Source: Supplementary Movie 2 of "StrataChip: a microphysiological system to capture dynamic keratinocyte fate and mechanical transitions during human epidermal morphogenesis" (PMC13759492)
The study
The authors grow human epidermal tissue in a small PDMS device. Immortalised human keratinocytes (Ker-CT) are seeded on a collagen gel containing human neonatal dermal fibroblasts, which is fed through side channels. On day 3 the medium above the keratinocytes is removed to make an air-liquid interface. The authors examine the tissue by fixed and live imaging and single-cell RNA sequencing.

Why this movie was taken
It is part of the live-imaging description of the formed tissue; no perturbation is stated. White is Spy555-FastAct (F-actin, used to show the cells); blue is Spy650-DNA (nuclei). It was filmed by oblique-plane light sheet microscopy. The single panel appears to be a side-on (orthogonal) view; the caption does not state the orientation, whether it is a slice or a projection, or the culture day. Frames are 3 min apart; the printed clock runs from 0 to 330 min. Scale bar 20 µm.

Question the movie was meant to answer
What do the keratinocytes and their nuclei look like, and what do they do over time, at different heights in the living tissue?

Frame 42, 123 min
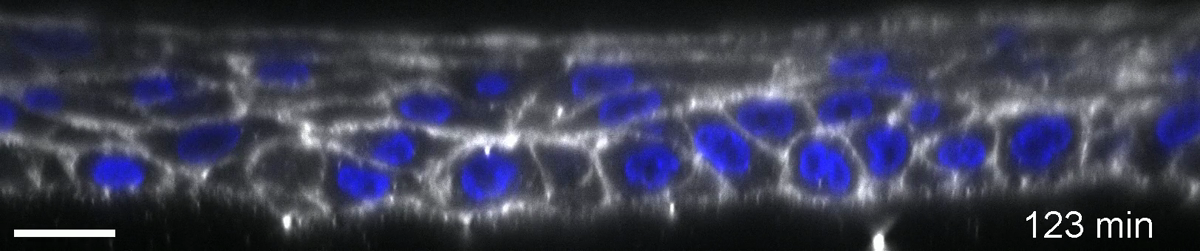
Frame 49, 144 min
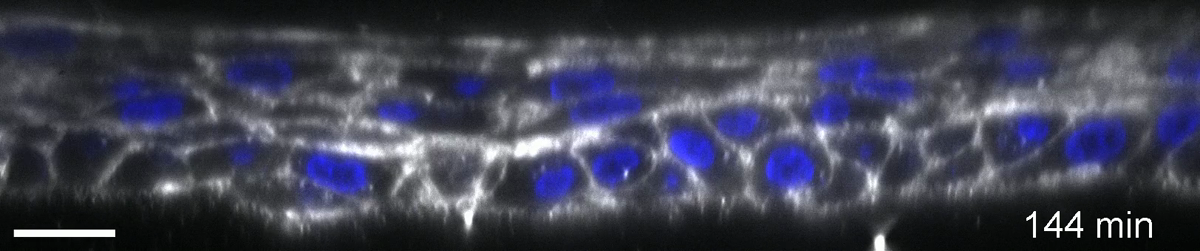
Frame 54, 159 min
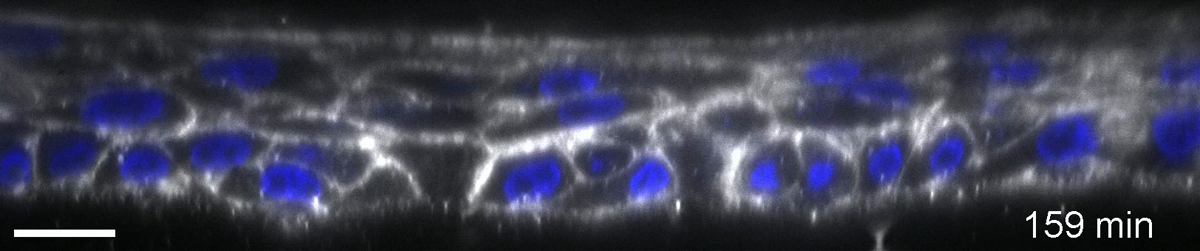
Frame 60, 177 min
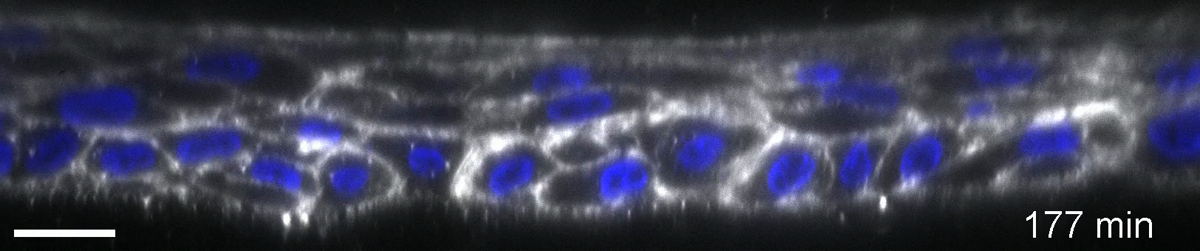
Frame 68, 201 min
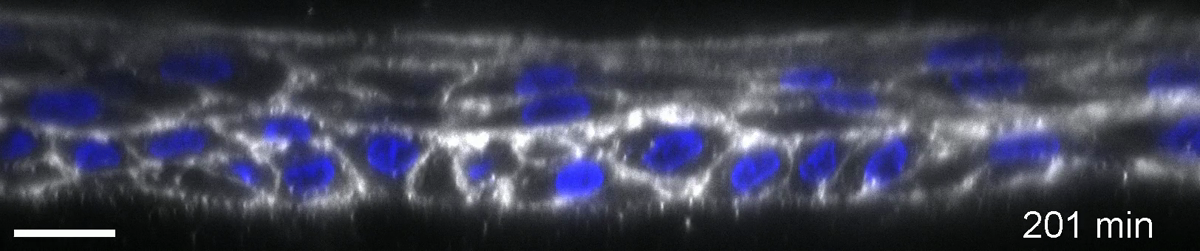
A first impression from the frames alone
Two stacked suprabasal cells creep past each other for about 3 h without separating in height. The frames appear to show the same pair of nuclei, one above the other, from about 111 to 300 min. At 111-123 min the lower nucleus sits roughly 5-7 µm behind the upper one in the common direction of travel. They are about aligned near 231 min, and by 291-300 min the lower nucleus leads by about 5 µm (my estimates by eye from the sheets). That is on the order of 10 µm of relative slip between touching layers in about 190 min. The comparison is relative and within one field, so stage drift cannot produce it. It suggests that suprabasal junctions behave as a slowly yielding, viscous contact, and that shear runs through the stratified layers instead of sitting only at the basal-suprabasal interface. The notes report shear mainly between basal and upper cells over short intervals.

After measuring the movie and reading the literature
One stacked upper cell pair shifts sideways
In a living human skin model, one nucleus above the basal layer overtook the nucleus stacked on top of it by about 11 µm in under three hours; this is one pair in one flat section, its speed is no larger than the differences seen between neighbours at the same height, and the cause is untested.

Two tests the claim needs are missing: volume tracking, because only one section is published, and any perturbation of junctions. One test went against it: the slip rate is no larger than the scatter between neighbours at the same height.

What is seen is clear. Basal keratinocytes travel leftward, mostly at 0.25-0.30 µm/min, and cells above follow more slowly. One pair of stacked nuclei changes order within this flow. Both leave unbroken trails for over three hours. The lower nucleus trails by 5.0 µm at frame 44, is level at frame 74 and leads by 6.0 µm at frame 98: 11 µm in 162 min, with 5-7 µm vertical spacing. Most actin-bounded ends of the two cells shift likewise, although one wall tracker disagreed. The lower cell lies almost on the actin line capping the basal layer, not well above it.

A fixed slice crossing oblique nuclei also produces false lateral motion. Both nuclei enter and leave the section, and the upper chord changes from 10.7 to 17.0 µm. Simulation with nuclear shapes from the z-stack could not reach 11 µm at aspect ratio 1.5 and did so in at most 13% of cases at 1.8. Sweep may contribute, but probably is not all.

Does it generalise within the field? In 12 of 14 other suprabasal pairs the lower nucleus moved faster leftward, but these pairs share nuclei. Among the five most directly stacked, four agreed, with a median of only 0.016 µm/min, while six same-height pairs differed by a median 0.081. With the pair masked, nuclear-channel displacement falls with height from -49 to -19 µm and then rises slightly; suprabasal tracks alone give rho 0.40, n=20, p=0.08, and actin shows no clean gradient. Two short actin movies show no basal-led shear, and one runs the other way.

I hold real relative motion of this pair at about 65%, and graded suprabasal shear at about 40-45%. Viscous junctions are an untested inference.

The paper mentions only 'layer-specific cell morphodynamics' for this movie and, where I read, measures none; Fig. 4 itself could not be viewed. Basal sheets sliding under passive suprabasal cells are known from mouse scratch wounds (PMC7723264). What might be new is slip between suprabasal cells in unwounded human tissue, and that rests on one followed pair. Tracking all nuclei in the authors' volumes would settle it.

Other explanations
1. Individual cell speed variation, no layer-wide shear: about 30%, compatible with real slip. For: same-height nuclei differ by a median 0.081 µm/min (n=6). Against: direction of relative motion agrees in 12 of 14 non-independent pairs; nuclear displacement falls with height over most of the range.
2. Section sweep across two oppositely oblique nuclei explains all of it: about 15-20%. For: both enter and leave the section together and the upper chord changes. Against: simulated pure sweep with measured aspect ratios (median 1.4, 90th percentile about 1.8) never reaches 11 µm at 1.5 and does so in 0-13% at 1.8; at 2.2, rarer than measured, 7-24%. Part contribution likely.
3. Nuclei shift within cells that do not slip: about 10%. For: suprabasal actin bands move alike on average; one wall tracker disagreed. Against: actin interior ends shift too.
4. Replacement by another nucleus: under 5%. For: upper dims and widens after about frame 72. Against: continuous trail with internal streaks.
5. Stage drift, deskew error or splice: under 2%. A rigid shift or fixed deskew error cannot change this offset over time (inference).

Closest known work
Nearest: PMC7723264 (Bornes 2020, opened at relevant passages): mouse scratch wounds; basal cells migrate beneath suprabasal cells that stay in place (basal median about 0.05 µm/min near the wound). It sets out leap-frog, collective-multilayer and sliding models and cites Park 2017 for both layers moving in full-thickness wounds (not opened). Same: basal-led motion, slower layers above. Differs: wounded mouse; suprabasal cells one class. Left as new: relative motion between two suprabasal cells at different heights in unwounded human tissue.
PMC5407900 (passages opened): stratified human keratinocyte sheet on collagen gel; basal-led collective motion, phase-contrast PIV up to 36.7 µm/h. Differs: no velocity by height in what I read.
PMC13680967 (abstract only): suprabasal junctions spread over the whole cell surface; background only.

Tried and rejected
Automatic centroids split ring-textured nuclei; retaken from kymograph edges. Actin correlation above 25 µm locks to zero, possibly static texture, not used. First height estimate used a truncated basal line, discarded. Actin ridge tracking collapsed seeds. 'All a slicing effect' was tested by simulation and not favoured. The claim that the slip rate stands out from ordinary cell-to-cell variation was tested and rejected. A check was a syntax error.

